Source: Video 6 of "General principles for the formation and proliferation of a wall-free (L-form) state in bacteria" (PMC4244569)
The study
The authors use drugs that block synthesis of the peptidoglycan precursor to switch several bacterial species into a wall-free state (L-forms), then study how these cells grow and what they require.

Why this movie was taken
It is part of a test of the role of fatty acid (membrane) synthesis. Corynebacterium glutamicum (ATCC13032) L-forms are kept in liquid osmoprotective medium (nutrient broth with sucrose-containing MSM) with D-cycloserine, which blocks wall precursor synthesis, plus 2 µg/ml cerulenin, an inhibitor of fatty acid synthesis. A companion movie shows the same conditions without cerulenin. Cells were placed in a coated glass-bottom dish and washed before filming. Single panel, phase contrast with a ×100 oil lens; no fluorescent marker. One image every 5 min for about 16 hr; the printed clock runs from 0 to 995 min. Scale bar 3 µm.

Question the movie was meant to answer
How do the size, shape and number of the L-form cells behave over time when fatty acid synthesis is partially inhibited?

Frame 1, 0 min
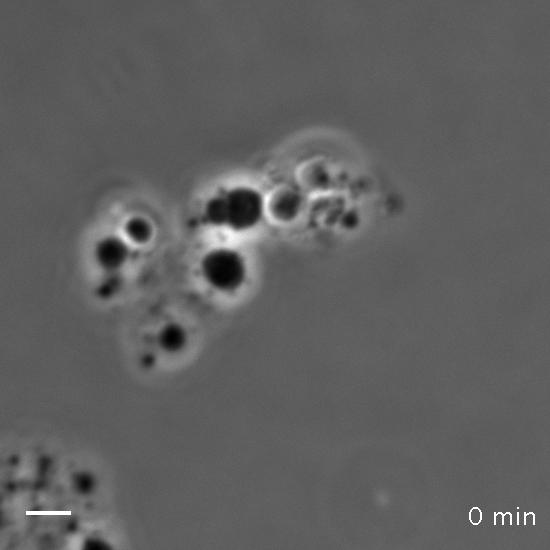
These are Corynebacterium glutamicum cells living without their wall. Normally this bacterium is a rod that inserts new peptidoglycan at its poles, and the wall both sets its shape and bears turgor. D-cycloserine blocks the D-alanine steps of precursor synthesis, so here only the membrane encloses the cytoplasm, and sucrose in the medium keeps osmotic pressure from bursting it. In other L-forms, such as those of Bacillus subtilis, proliferation does not need the FtsZ division machinery: membrane made in excess of volume lets the cell deform, bleb and split into progeny (PMC4510147). Cerulenin inhibits the fatty acid synthase condensation step, so the experiment asks what happens when volume growth continues but membrane supply is limited.

At the start the cells are already rounded, with no rods in view, as expected once the wall stops dictating shape. Dense, phase-dark bodies roughly 1.5–2.7 µm across probably retain full cytoplasm. Smaller dark granules lie among them, probably fragments. The paler, bright-rimmed bodies could be cells that have lost contents or intact cells lying out of focus; one frame cannot tell. Two dark bodies touch in the central cluster, and again one frame cannot separate a dividing cell from two neighbours. The large, nearly spherical cell below them is a good one to follow, because it shows no obvious protrusions.

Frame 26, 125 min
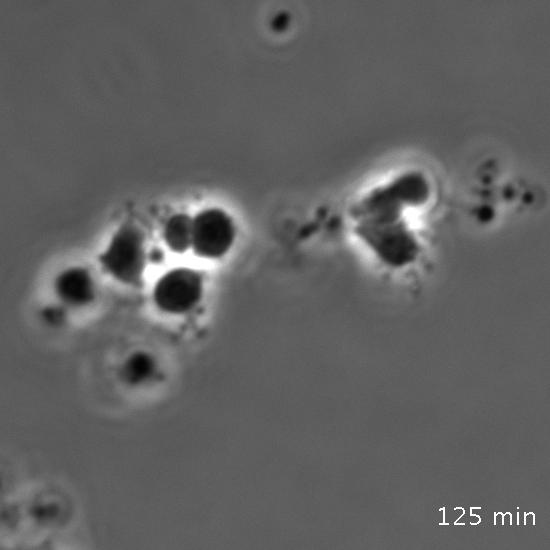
The L-forms are still growing and deforming, so this cerulenin dose has not stopped membrane supply outright. In the right group, two large, dense cells are clear within the first 10 min where pale vesicles lay, so those were cells out of focus rather than emptied ones. They roll over each other and become irregular, then elongated, meeting at one end by 125 min. Departing from a sphere requires surplus surface for the volume, so they probably add membrane faster than the round cells.

One of them also trails granules, and at 105 min these form a straight beaded string more than 10 µm long. That is probably a membrane tube breaking up into beads; in Listeria L-forms, beaded strands of this kind stay linked to the mother cell and can give rise to progeny (PMC5123018). No clean split into large daughters is seen.

Growth is uneven. The reference sphere goes only from about 2.7 to 3.0 µm and the touching pair also swells slightly; the pair keeps a clear boundary, neither separating nor merging, so they may be neighbours. The small round cell of the left group is already angular or oval by 15 to 25 min, then lobed and angular from about 105 min. It reaches roughly 3 by 4 µm, but its first jump in size takes minutes, so much of that is focus.

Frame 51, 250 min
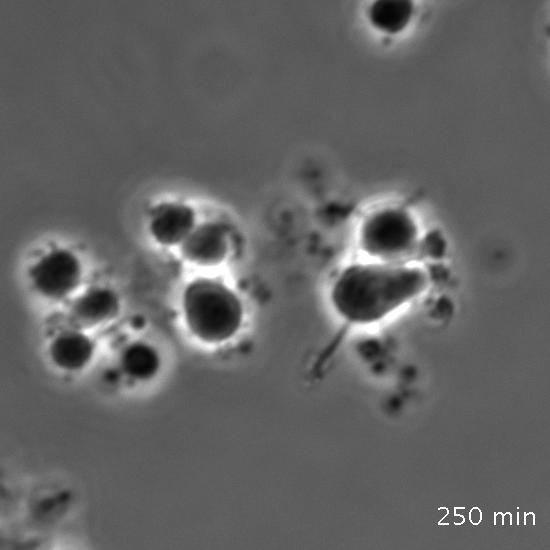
The L-forms now have enough surface to neck, bud and push out thin membrane, which is the nearest this movie comes to division. In the left group the angular cell draws out after 140 min and by 175 min is a dumbbell about 6 µm long with a narrow waist. From 190 min an oval body and a separate round one of about 2 µm are often seen in its place. It may have divided, but in several later frames only one body is resolved, so completed scission is not proved.

In the right group, the lower cell forms a broad body with a narrower lobe and keeps this neck from about 165 to 235 min, then relaxes into a taper by 250 min. That looks like scission attempted and not completed, perhaps because cerulenin limits surplus membrane. Its upper neighbour carries a round body of nearly 2 µm at its side at 185 to 205 min, probably a bud, and granules gather around both cells. By 250 min the lower cell also carries a thin process, probably a membrane tube, which strengthens the idea that the beaded strings are shed membrane.

The reference sphere grows from about 3.0 to 3.7 µm and stays mostly smooth, so volume nearly keeps pace with surface there. The touching pair pivots but stays two bodies. The cell at the top drifted in, so it is not progeny.

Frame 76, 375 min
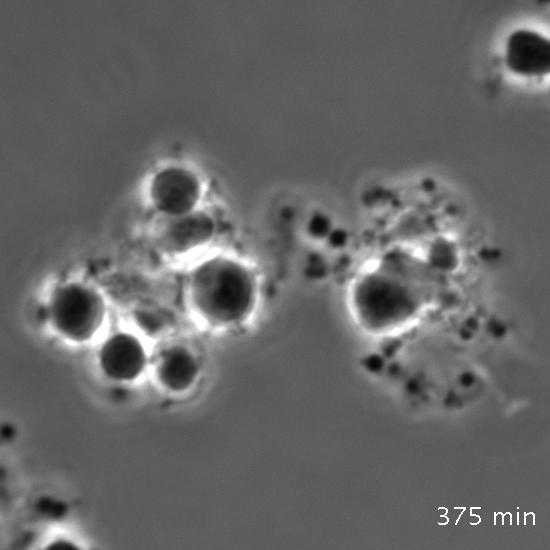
The L-forms keep spending surplus membrane on lobes, tubes and small pieces, while the rounder cells only swell. In the right group, the lower cell pushes its lobe out until, from 345 to 370 min, it looks like a round body joined by a pale neck, the closest approach to scission in this cell. By 375 min the lobe is faint and no free daughter is seen. Its membrane process lengthens to roughly 8 µm by 305 to 335 min, then fades and is no longer visibly attached, so membrane can be drawn out without making a sizeable daughter.

The upper cell goes from nearly round to lobed and flattened by 310 min, and by 375 min only pale material and many granules lie in its place. It may have fragmented, or it may have tilted or sunk out of focus. A dark round body about 2 µm across stays beside it from about 330 min; its position fits the bud carried there earlier.

The reference sphere goes from about 3.7 to 4.1 µm and its round neighbours also enlarge without dividing, consistent with membrane supply only just matching volume growth. One partner of the touching pair looks ragged from 355 min while the other stays round, supporting two separate cells. One lower-left cell vanishes by 270 min and another appears from 355 min; drift or focus could explain both.

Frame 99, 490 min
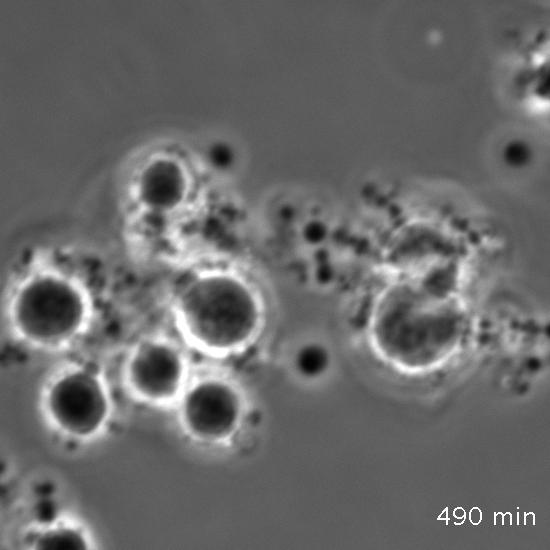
The L-forms are still making membrane under cerulenin, but it goes into swelling and small fragments, with no clean split into large daughters. In the right group the lower cell's lobe is drawn back: it is a taper at 390 min, a short lobe at 410 min and part of one broad outline by 425 min. A neck that retracts like this suggests that volume growth took up the slack surface before scission. The cell then becomes broader, paler and mottled, suggesting diluted cytoplasm, internal vesicles or flattening. The upper cell is again a distinct oval body from about 400 min, so it had not lysed, and the dark body of about 2 µm sits at the junction. At 465 min beads hang from the lower cell on a visible thread, so some granules are tethered membrane fragments.

The left-hand cell widens by roughly a quarter. The reference sphere turns oval and blunt-cornered from about 395 to 430 min, then rounds up larger, to about 4.6 µm, its surplus surface probably also absorbed by volume growth.

The ragged partner of the touching pair is no longer recognisable by 490 min; granules and broad defocused halos lie there, so it broke down or left the focal plane. The lower-left cluster seems to go from two cells to one to three, but bright, defocused bodies beside it make overlap likelier than division. The three isolated round bodies at 490 min may have drifted in.

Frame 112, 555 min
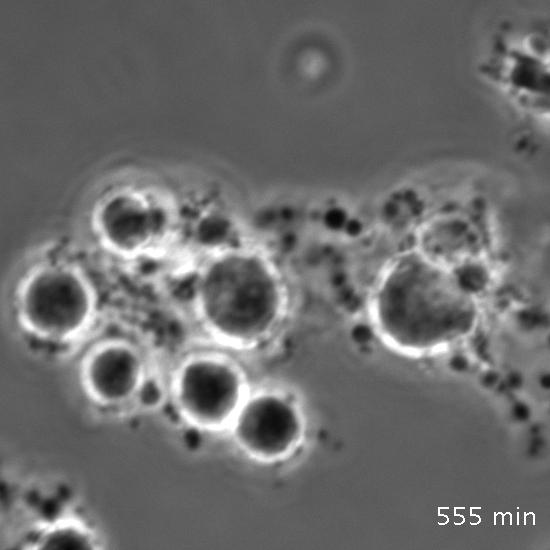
The L-forms keep swelling and throwing off small material, and still no large daughter separates. The lower cell of the right group rounds up to about 6 µm but stays pale and mottled, so volume growth has probably outpaced cytoplasm density. A dark body under 2 µm sits at its junction with the upper body throughout, neither growing much nor leaving; it could be a stalled bud or a trapped fragment.

The upper body holds grey contents through 550 min and looks smaller and thin-edged, with dark granules in or over it, only at 555 min. Leakage would give that look, but so would rotation or a change of focus, and one frame cannot decide.

The compact top cell of the left group gains a small dark companion of about 1.5 µm, pressed against it from 495 min and overlapping its outline in several frames up to 555 min. This could be a bud or a fragment held against the surface. A similar small dark body lies against the flank of the reference sphere from about 495 min.

The reference sphere, now about 5.1 µm, turns oval and relaxes repeatedly without necking, so its spare surface is small. The three cells below it vary in apparent size, partly through focus. The isolated bodies at 490 min soon leave, supporting drift.

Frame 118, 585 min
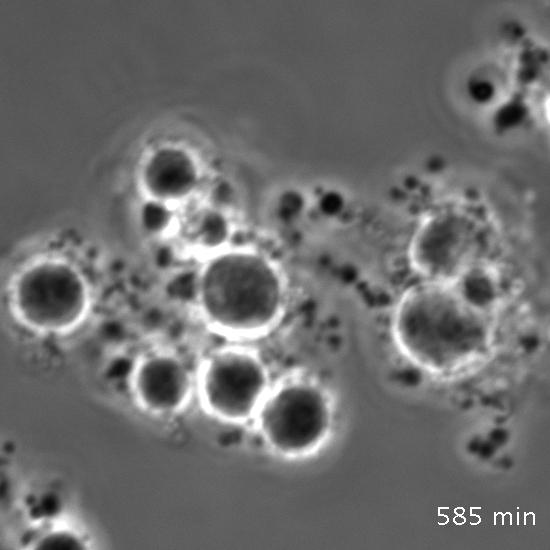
The L-forms gain little size over these 30 minutes and no large daughter separates, so swelling is too slow to read at this scale: the reference sphere stays near 5.1 µm, without a neck. The top cell of the left group is a round cell of about 3.5 µm, and the small dark body that was pressed against it sits just below it, clearly distinct by 585 min. That could be a bud that has pinched off, but a fragment rolling out from beneath fits equally well, and overlap of the two explains the cell's uneven look better than an internal vesicle would.

In the right group, the upper body shows grey contents from 560 min, so its thin-edged look at 555 min was a passing change of orientation or focus; a lysed cell would not refill within minutes. The dark body at the junction is still held there, and the large lower cell stays pale and mottled. The three cells below the reference sphere shrink and re-expand too quickly for growth, so focus or tumbling is likelier.

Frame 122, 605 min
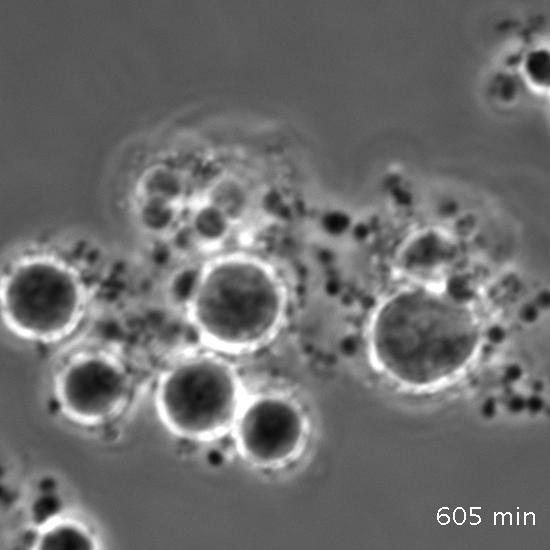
The top cell of the left group dims abruptly, most likely by leaving the focal plane rather than by breaking up. It stays a compact sphere of about 3.5 µm through 595 min and looks uneven at 600 min. By 605 min a paler, smaller-looking body takes its place among granules, still with the same two small dark bodies below it, and a new pale rounded outline shows beside them. With no wall, a local membrane failure could lyse such a cell within minutes, but the unchanged arrangement of its companions argues against it. The leftmost cell of the lower row likewise looks ragged at 590 min and is an intact sphere again by 595 min, so focus or tumbling can mimic breakdown.

In the right group, the upper body looks smaller and more irregular after 595 min; loss of material is possible, but its outline has varied this way before. The lower cell looks broader and stays mottled. The reference sphere reaches about 5.3 µm and remains smooth, without a neck. Swelling, rather than division into large daughters, still fits limited membrane supply.

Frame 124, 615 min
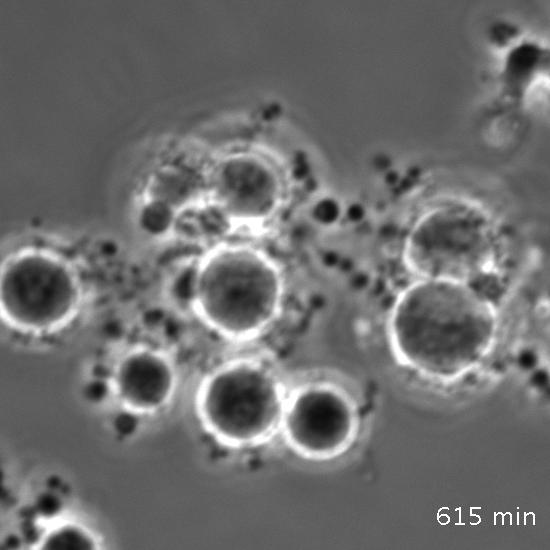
The L-forms are mostly rearranging rather than growing or dividing, and a larger cell has come into view at the top of the left group. Beside the dimmed top cell, on the side toward the right group, an irregular outline at 610 min becomes a round, mottled cell of about 3.8 µm by 615 min. It comes up too fast to be growth and appears away from the top cell's position, so it is a different cell rising into focus. It may be the lost partner of the old touching pair, but that link was not followed. The top cell itself remains as a pale body with its small dark companion below it.

In the right group, the upper body is broad and round again, about 4.5 µm, so it had not lost material. The dark body is still held at its junction with the lower cell.

The lower row slides relative to the reference sphere, showing how loosely these cells sit; its leftmost cell looks smaller, then partly recovers, too fast for growth. The reference sphere, about 5.2 µm, shows no neck, and no large daughter separates.

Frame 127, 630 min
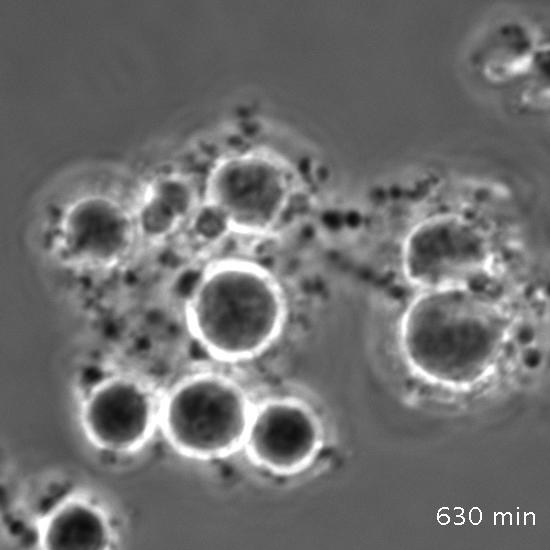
The L-forms rearrange and flex without multiplying, so spare membrane still seems too scarce to complete a division. The leftmost lower-row cell becomes angular at 620 min and is round again by 625 min, as expected for a wall-free cell with a little slack surface and tension that restores the sphere. The row then closes into a touching line of the same three cells, by movement rather than division.

The left-hand cell moves in beside the top cluster, looking smaller and fuzzier-edged, probably from a focus change as it tumbles. There the old top cell and its small companion are distinct at 620 and 625 min, so their bilobed look at 630 min is contact, not a new split. The mottled upper cell beside them sharpens to a little over 4 µm, still partly out of focus.

In the right group, the upper body is irregular and flattened against its neighbour, so the rounding at 615 min was transient. The reference sphere stays smooth at about 5.3 µm; a small dark body about 1.5 µm across stays against its flank throughout, perhaps a tethered fragment or tiny bud, and does not enlarge over these 15 minutes.

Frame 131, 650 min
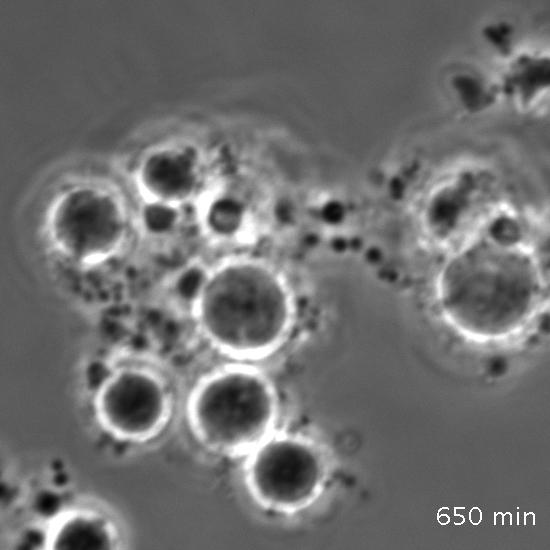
Two L-forms fade and others sharpen over these 20 minutes, and the pattern fits cells shifting through the focal plane better than cells dying. The mottled upper cell of the left group grows paler and smaller-looking by 640 to 645 min, and at 650 min only hazy material and a small dark-edged body remain there. Over the same minutes the old top cell beside it turns from a pale body into a dark, sharp one of about 3.3 µm, with its companion still beneath. One cell dimming as its neighbour sharpens suggests that the cluster is tilting. Leakage from the upper cell cannot be excluded from these frames alone.

In the right group, the upper body is broad and rounded at 635 min, then becomes an irregular dark patch by 650 min as the group turns and moves. Fragmentation is possible, but this body has changed outline before and recovered. The small junction body persists, supporting a trapped fragment or stalled bud.

The lower row bends and its leftmost cell parts and re-touches, so these are loosely adhering neighbours. The reference sphere, about 5.5 µm, remains unnecked.

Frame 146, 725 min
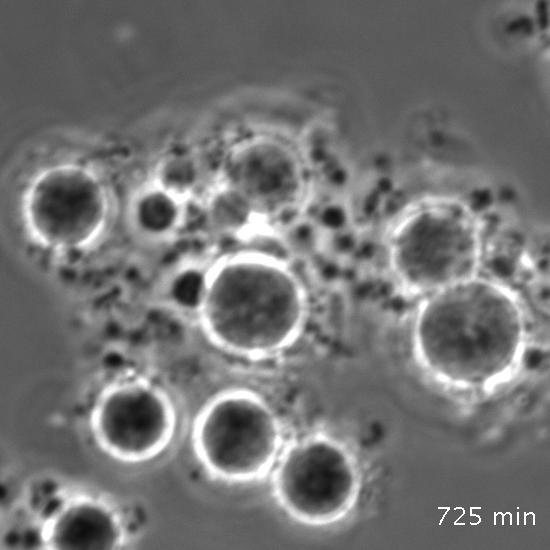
The L-forms survive as intact, slowly swelling spheres. In the right group, the upper body is rounded again from about 655 min and a mottled sphere of roughly 5 µm by 725 min. In the left group, the mottled upper cell returns as a large pale sphere at 665 min and repeatedly after that, blurred in between, so it drifts through focus and has not lysed. The old top cell beside it does the same.

Small bodies are growing too. The dark body on the flank of the reference sphere enlarges from about 1.4 to nearly 2 µm and stays attached, and the companion beneath the old top cell is now a compact dark sphere of more than 2 µm. They therefore look less like inert debris and more like small living cells, whether buds or fragments that kept cytoplasm and a way to make membrane.

The reference sphere reaches about 5.9 µm without a neck. The lower row remains three cells: its last member swings up beside its neighbour and back down repeatedly, which is passive movement. Granules remain abundant around both groups, but no large daughter separates. Membrane synthesis probably still supports slow enlargement, with too little surplus surface for efficient scission under cerulenin.

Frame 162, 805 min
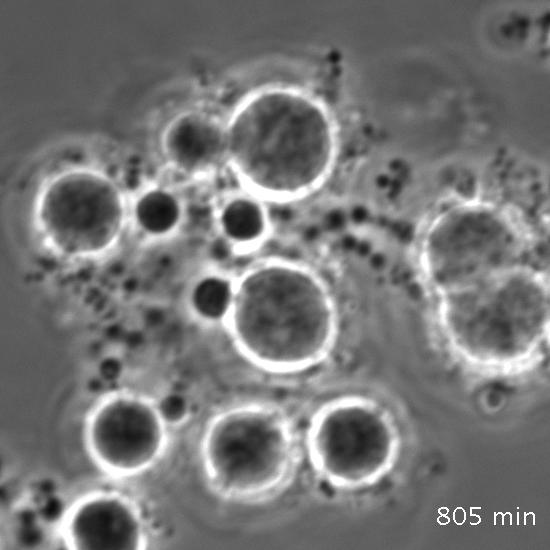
The upper cell of the left group comes fully into view as the largest sphere there, and membrane synthesis still supports expansion under cerulenin. It is a blurred pale sphere at 725 min, about 5.7 µm at 750 min and a crisp 6.5 µm at 805 min. Much of the early gain is focus, but some enlargement after 750 min is probably real. Its texture is paler than that of the smaller spheres, perhaps because cytoplasm is diluted as the cell swells.

The reference sphere grows to about 6.2 µm without a neck. The dark body on its flank is now a round sphere of about 2.5 µm, clearly larger than at 725 min, and remains in contact, so it is growing although its origin is unclear. The body beneath the upper cell changes from grey to a compact dark sphere of about 2.6 µm, at least partly by coming into focus.

In the right group, the two large cells, nearly 7 and 6 µm across, press together and overlap more, yet a boundary persists, so fusion is not shown. The lower row remains three cells that only shift position.

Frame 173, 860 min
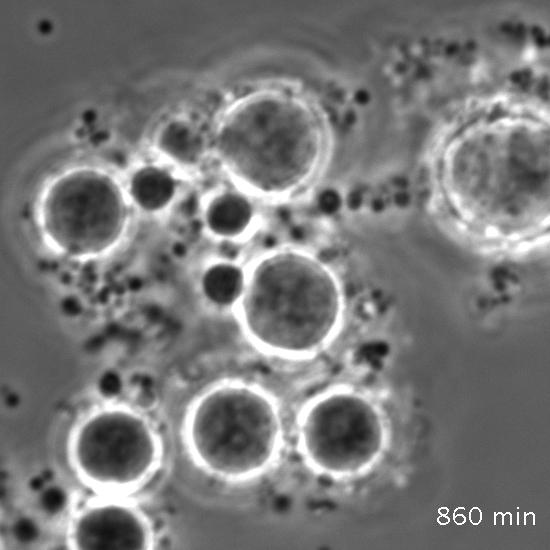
The two large cells of the right group have either fused or stacked on top of each other; nothing else here amounts to an event. Their boundary is clear at 815 min, blurs from about 825 to 840 min, and by 860 min one broad, mottled outline with concentric rims remains, partly out of view. Wall-free membranes can fuse when pressed together, and the combined outline of roughly 8 µm is wider than either cell alone and about the size expected from merging their volumes. However, the nested rims and uneven interior also fit one cell rolling partly over the other, and no membrane opening is seen.

The other L-forms change little: the reference sphere is about 6.3 µm and unnecked, its flank body of about 2.7 µm is still attached, and the upper cell's growth has paused. A line of beads still bridges toward the right group while other granules scatter, so it is probably tethered membrane fragments. The cell now touching the lower row repeatedly drifts in and out of contact, so it is a neighbour, not a daughter.

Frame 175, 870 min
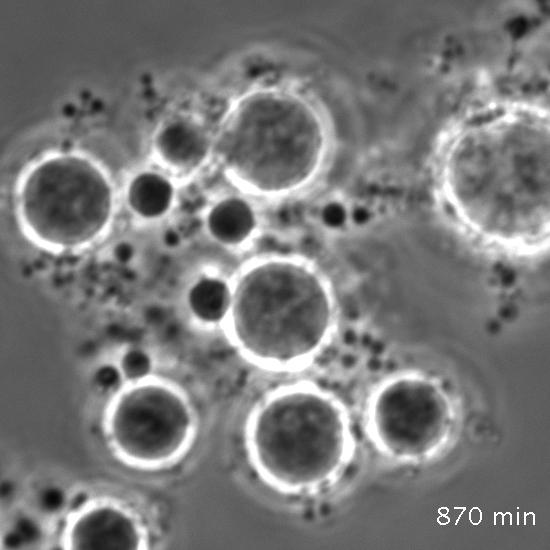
The L-forms mostly rearrange over these 10 minutes, with no sign of division. The lower row spreads apart, its leftmost cell parting from the cell below, which confirms loose contact between neighbours. That leftmost cell looks shrunken at 865 min and regains its size by 870 min, too fast for real volume loss and regrowth, so focus explains it. Two small dark bodies stay at its edge as it moves, so they are probably stuck or tethered to it.

The reference sphere likewise moves with its flank body, which strengthens the case for attachment, though adhesion and a membrane link look the same here. The upper cell's edge draws slightly toward the grey body beside it; this could be a membrane connection or simply contact.

In the right group, the nested rims give way to a simpler outline by 870 min. This leans slightly toward fusion, but full overlap remains possible because the interior is still uneven.

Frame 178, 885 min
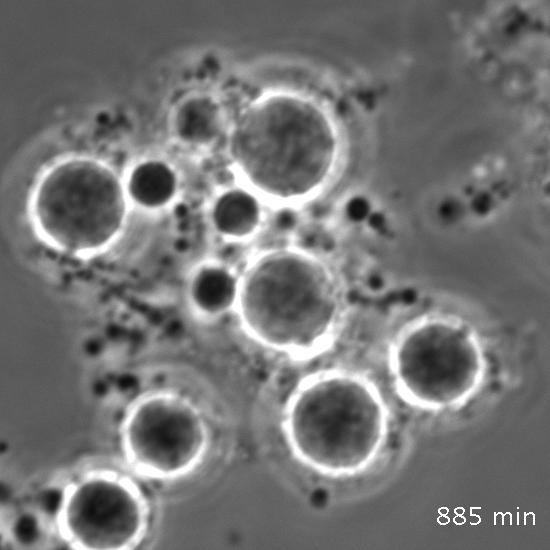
The large right-group cell leaves view abruptly, and these frames do not show whether it drifted out or burst. It is still a rimmed, mottled body at 875 min, already cut by the border, is gone by 880 min, and by 885 min only granules and a little pale material lie near its place. A bare membrane stretches only a few percent before tearing, and tension rises with radius at a given pressure, so a swollen or recently fused cell would be vulnerable. But it had been moving outward, and no collapsed envelope or burst of debris is left behind, so drift is the simpler reading. Its loss leaves the fusion question unresolved.

The other L-forms neither swell measurably nor divide. The reference sphere stays round with its flank body. Beside it, beads about 3 µm end to end appear joined by a thin thread at 885 min, supporting tethered membrane fragments.

The upper cell rounds up apart from its grey neighbour, so the drawn edge at 870 min was probably contact. The two small bodies now sit clear of the leftmost lower-row cell, weakening the case for attachment.

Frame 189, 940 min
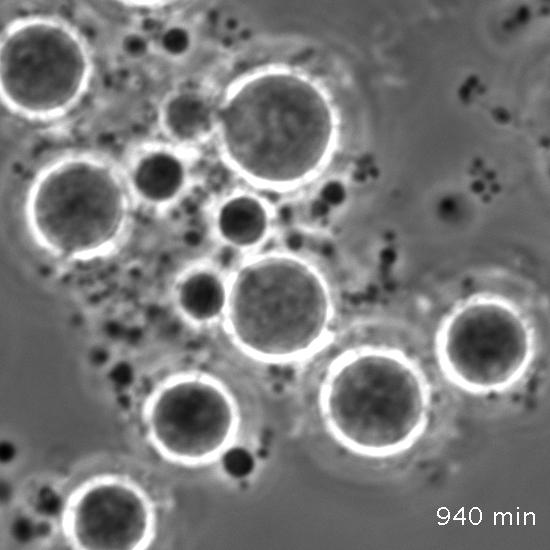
The L-forms remain intact and nearly static in number, with only slow expansion, so residual membrane synthesis under cerulenin still does not yield large daughters. The upper cell of the left group gains slightly, to roughly 7 µm, and the reference sphere reaches about 6.5 µm, unnecked, with its flank body, now about 2.9 µm, still in place. The brief shrinkage of the nearest lower-row cell at 895 min reverses by 905 min, so it is focus, not volume loss.

The large right-group cell most likely drifted out rather than burst, because a bright curved rim returns at the border near its old place at 890, 910 and 930 min.

New bodies look like arrivals. The large sphere above the left-hand cell comes in at full size, and a dark body of about 1.6 µm beside the leftmost lower-row cell is there by 930 min with no preceding bud.

The upper cell meets its grey neighbour again at 910 and 940 min, so a tether is possible. Where the right group had been, two bead clusters stay joined by a fine thread from 930 to 945 min, good evidence that some beads are linked by membrane, as in the strands of Listeria L-forms (PMC5123018).

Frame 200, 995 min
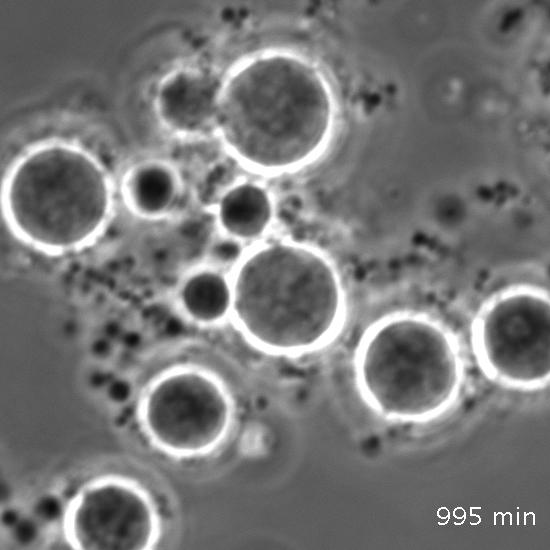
The L-forms end the movie as large spheres that keep growing without dividing. The reference sphere reaches about 6.7 µm and is still unnecked, with its flank body, now about 3 µm, in place. Since it began near 2.7 µm, its surface has risen roughly sixfold and its volume about fifteenfold, far beyond what membrane stretch allows, so lipid synthesis must have continued under cerulenin. A sphere has the least surface for its volume, so that new membrane has probably been used up by swelling, leaving little for scission. The left-hand cell also enlarges, from about 5.9 to 6.4 µm, while the upper cell stays near 7.1 µm.

The grey body follows the upper cell and mostly stays against it, so adhesion or a membrane link is likelier than chance contact. The rightmost lower-row cell shows a pale round inclusion at 985 and 995 min, possibly an internal vesicle, or one lying over it.

The large sphere that had arrived above the left-hand cell is gone by 950 min, as expected for a drifting cell. Small granules persist, but no large daughter separates.

